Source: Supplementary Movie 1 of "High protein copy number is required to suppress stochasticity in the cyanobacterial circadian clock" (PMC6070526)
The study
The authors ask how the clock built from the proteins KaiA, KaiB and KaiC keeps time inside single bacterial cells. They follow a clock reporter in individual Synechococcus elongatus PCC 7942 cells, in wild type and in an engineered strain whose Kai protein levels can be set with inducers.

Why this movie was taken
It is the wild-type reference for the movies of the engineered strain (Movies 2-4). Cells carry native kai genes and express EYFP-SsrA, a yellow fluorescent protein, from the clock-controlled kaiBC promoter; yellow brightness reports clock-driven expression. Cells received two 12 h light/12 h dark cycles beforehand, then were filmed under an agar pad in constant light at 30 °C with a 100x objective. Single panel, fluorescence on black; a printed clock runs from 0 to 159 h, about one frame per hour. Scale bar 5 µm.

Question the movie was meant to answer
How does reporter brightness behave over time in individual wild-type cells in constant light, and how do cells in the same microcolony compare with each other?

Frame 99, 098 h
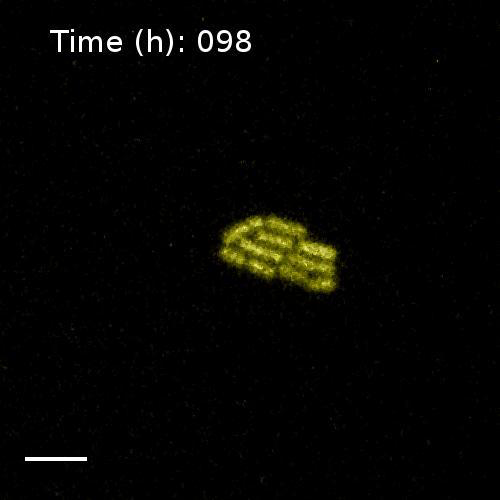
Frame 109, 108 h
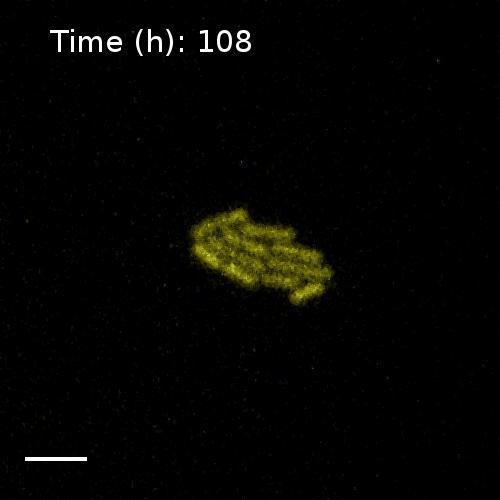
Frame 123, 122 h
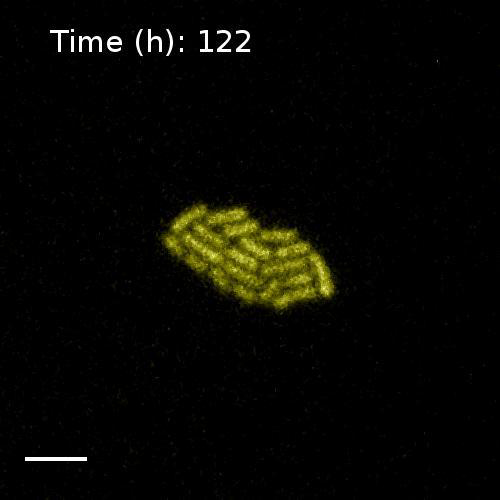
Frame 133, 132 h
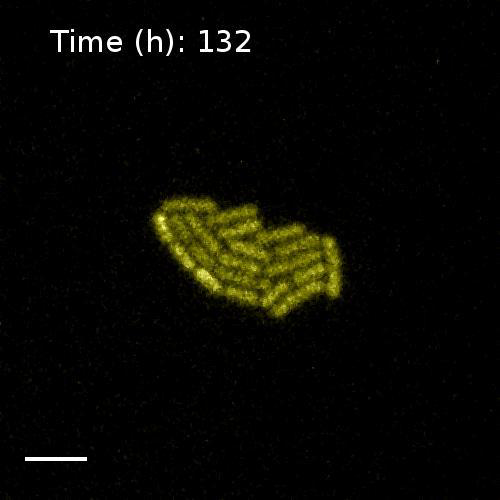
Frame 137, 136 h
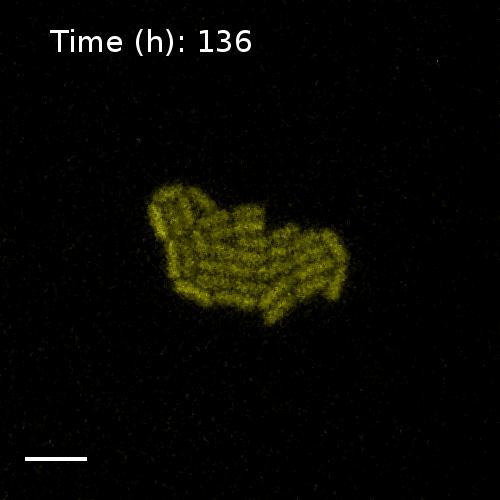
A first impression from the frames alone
The lineage that divided twice in quick succession is the one that becomes phase-delayed. Frames and notes: one outer rod splits by 83 h, and its products split again by 93-95 h, giving four short rods in a row. That row is dimmer than the interior on the rise at 95-98 h, brighter on the fall at 104-109 h, and late again at 118-136 h. Sisters and cousins at 53 and 77 h showed no such lag. The notes report the short cycles and the delay separately; here they fall in the same part of the colony. Established: Kai proteins are partitioned at division, and low copy number raises clock noise. Inference: two divisions within 10-12 h, made while reporter synthesis was low or only recovering, could have left small cells with fewer or unevenly shared Kai molecules and set the phase back. This is one lineage, so coincidence is possible.

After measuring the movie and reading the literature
Late-running family of cells also divided twice
In one small colony of normal cyanobacteria, the one family of four that divided twice in about ten hours ran about two hours behind its relatives and stayed behind, but with a single such family the film cannot show that the divisions caused the lag, and an ordinary inherited clock error explains it well enough.

The test that would decide this claim, phase shift against interdivision time over many lineages, cannot be run here. This film gives one tracked family that divided twice, out of four families in one colony.

Within that limit, the first reader saw something real. Of the four cells at frame 80, three divide once by frame 100. The lower outer one divides twice, at about frames 84-85 and 93-96, giving four short cells. All four peak later than all six cousins, mean frame 103.7 against 101.7. Their seven descendants all peak later than the twelve others, 129.1 against 126.65. Some still look late at the end of the film. Other rim cells are not late, and the row is dim on the rise while three of the four cells are bright on the fall, so this is a phase offset and not an edge or gain effect.

Cause is another matter. The ancestor was already the latest of its generation, by 0.5 h over two cousins and 1.8 h over the third. The row's brightness relative to the colony falls from 1.12 to 0.87 between frames 90 and 93, before or as the second split becomes visible. All four granddaughters shift the same way, whereas uneven sharing of clock proteins at the second division would tend to scatter sisters (inference). Family increments are 25.6, 25.05, 24.35 and 24.2 h, so this family leads the next by only about half an hour. Its excess of about 1.1 h over the six cousins is close to the published wild-type timing error, just under 5% per cycle. Length does not predict the next cycle in the twelve unrelated cells, and the paper's Fig. 2d finds wild-type timing error flat across length.

Several measurements go the other way. Against this colony's own spread the excess is about two standard deviations, and three of the four cells exceed every cousin. The ancestor's fall was nearly in step with its cousin's, so most of the lag arose after the first division. Short cells within the late family had slightly longer next cycles (seven related cells, post hoc). In Movie 2 one undivided long cell was earliest of seven, although the shortest cell came second.

The best account, at about 70%, is that one ancestor's clock drifted and its descendants inherited the offset. That the longest cell also divided early fits known size control in this species. Accurate inheritance of phase through division is already published (PMC12000584), and the source paper plots such spread without naming this family. No Kai protein was imaged, so any mechanism is untested.

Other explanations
1. Two quick divisions left few or unevenly shared Kai molecules and set the phase back (first reader): about 10%. FOR: 1 of 1 tracked doubly divided family is latest; within the L family short cells tend to longer next increments (rho -0.73, p 0.06, n 7, related cells, post hoc); over all 19 cells rho -0.40, p 0.09, driven by that family; Movie 2's undivided long cell is earliest. AGAINST: lag present by f91-93; same direction in 4 of 4; no length effect in the 12 other cells (rho +0.15, p 0.65); Fig. 2d shows wild-type timing error flat across length, though it measures scatter, not signed delay; PMC12000584 finds phase accurately inherited through division.
2. The FIRST division (f84-85), earlier than its cousins', shifted the phase: about 10%. FOR: most of the lag arises just after it. AGAINST: the other three cells also divided within a few frames and are not late.
3. Reverse cause, a late clock phase permitted the extra division: about 5%. FOR: the clock modulates division probability (PMC6275512). AGAINST: lead-up lag was only 0.5 h over TL/TR.
4. Local environment or rim position: about 3%. AGAINST: non-L rim cells are not late. The lower edge alone could not be tested separately.
5. Growth dilution of the reporter or neighbour haze: about 2%. AGAINST: lag persists for a further measured cycle and is seen on both flanks.

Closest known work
Nearest: PMC12000584 (passages opened): wild-type S. elongatus in a microfluidic mother machine; phase accurately inherited through division, sister phase difference independent of the mother's phase at division; cites earlier work that division does not affect clock timing. Same question, far larger data. What is left as new: a test of two quick divisions specifically, which the passages read do not contain and this film cannot supply.
PMC6070526 (source, passages and figures opened): same movie; wild-type phase spread, no wild-type length effect on timing error.
PMC6275512 (passages opened): clock and size control set division time; cells born in late subjective night or early day add less length before dividing. Clock to division, not division to clock.
PMC12280161 (passages opened): reconstituted clock in vesicles; models reassigning Kai levels at each division, with transcriptional feedback keeping cells in step. Closest to the first reader's mechanism, but a model.
PMC8064755 (abstract only): Anabaena filaments, coupling and gating.
Recalled but not found: Mihalcescu 2004, Yang 2010, Paijmans 2016 (leads only).

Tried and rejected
Two automatic segmentations, meant to correlate cell length with brightness in Movies 1 and 2, missed the known late L cells. They failed that positive control, so none of their correlations are used, either way. Rim against interior was tested and did not explain the lag. Dependence on assumed period was tested and found absent. Not done: tracking individual cells at f143-160, finding other doubly divided cells there or in Movie 2, and measuring Movies 3-4. Searches did not return the remembered gene-replication and transcriptional-feedback papers. My first version compared the 1.1 h excess only with the published timing error; against this colony's own spread it is about two SD, so the probability of ordinary noise is lowered from 80% to 70%.

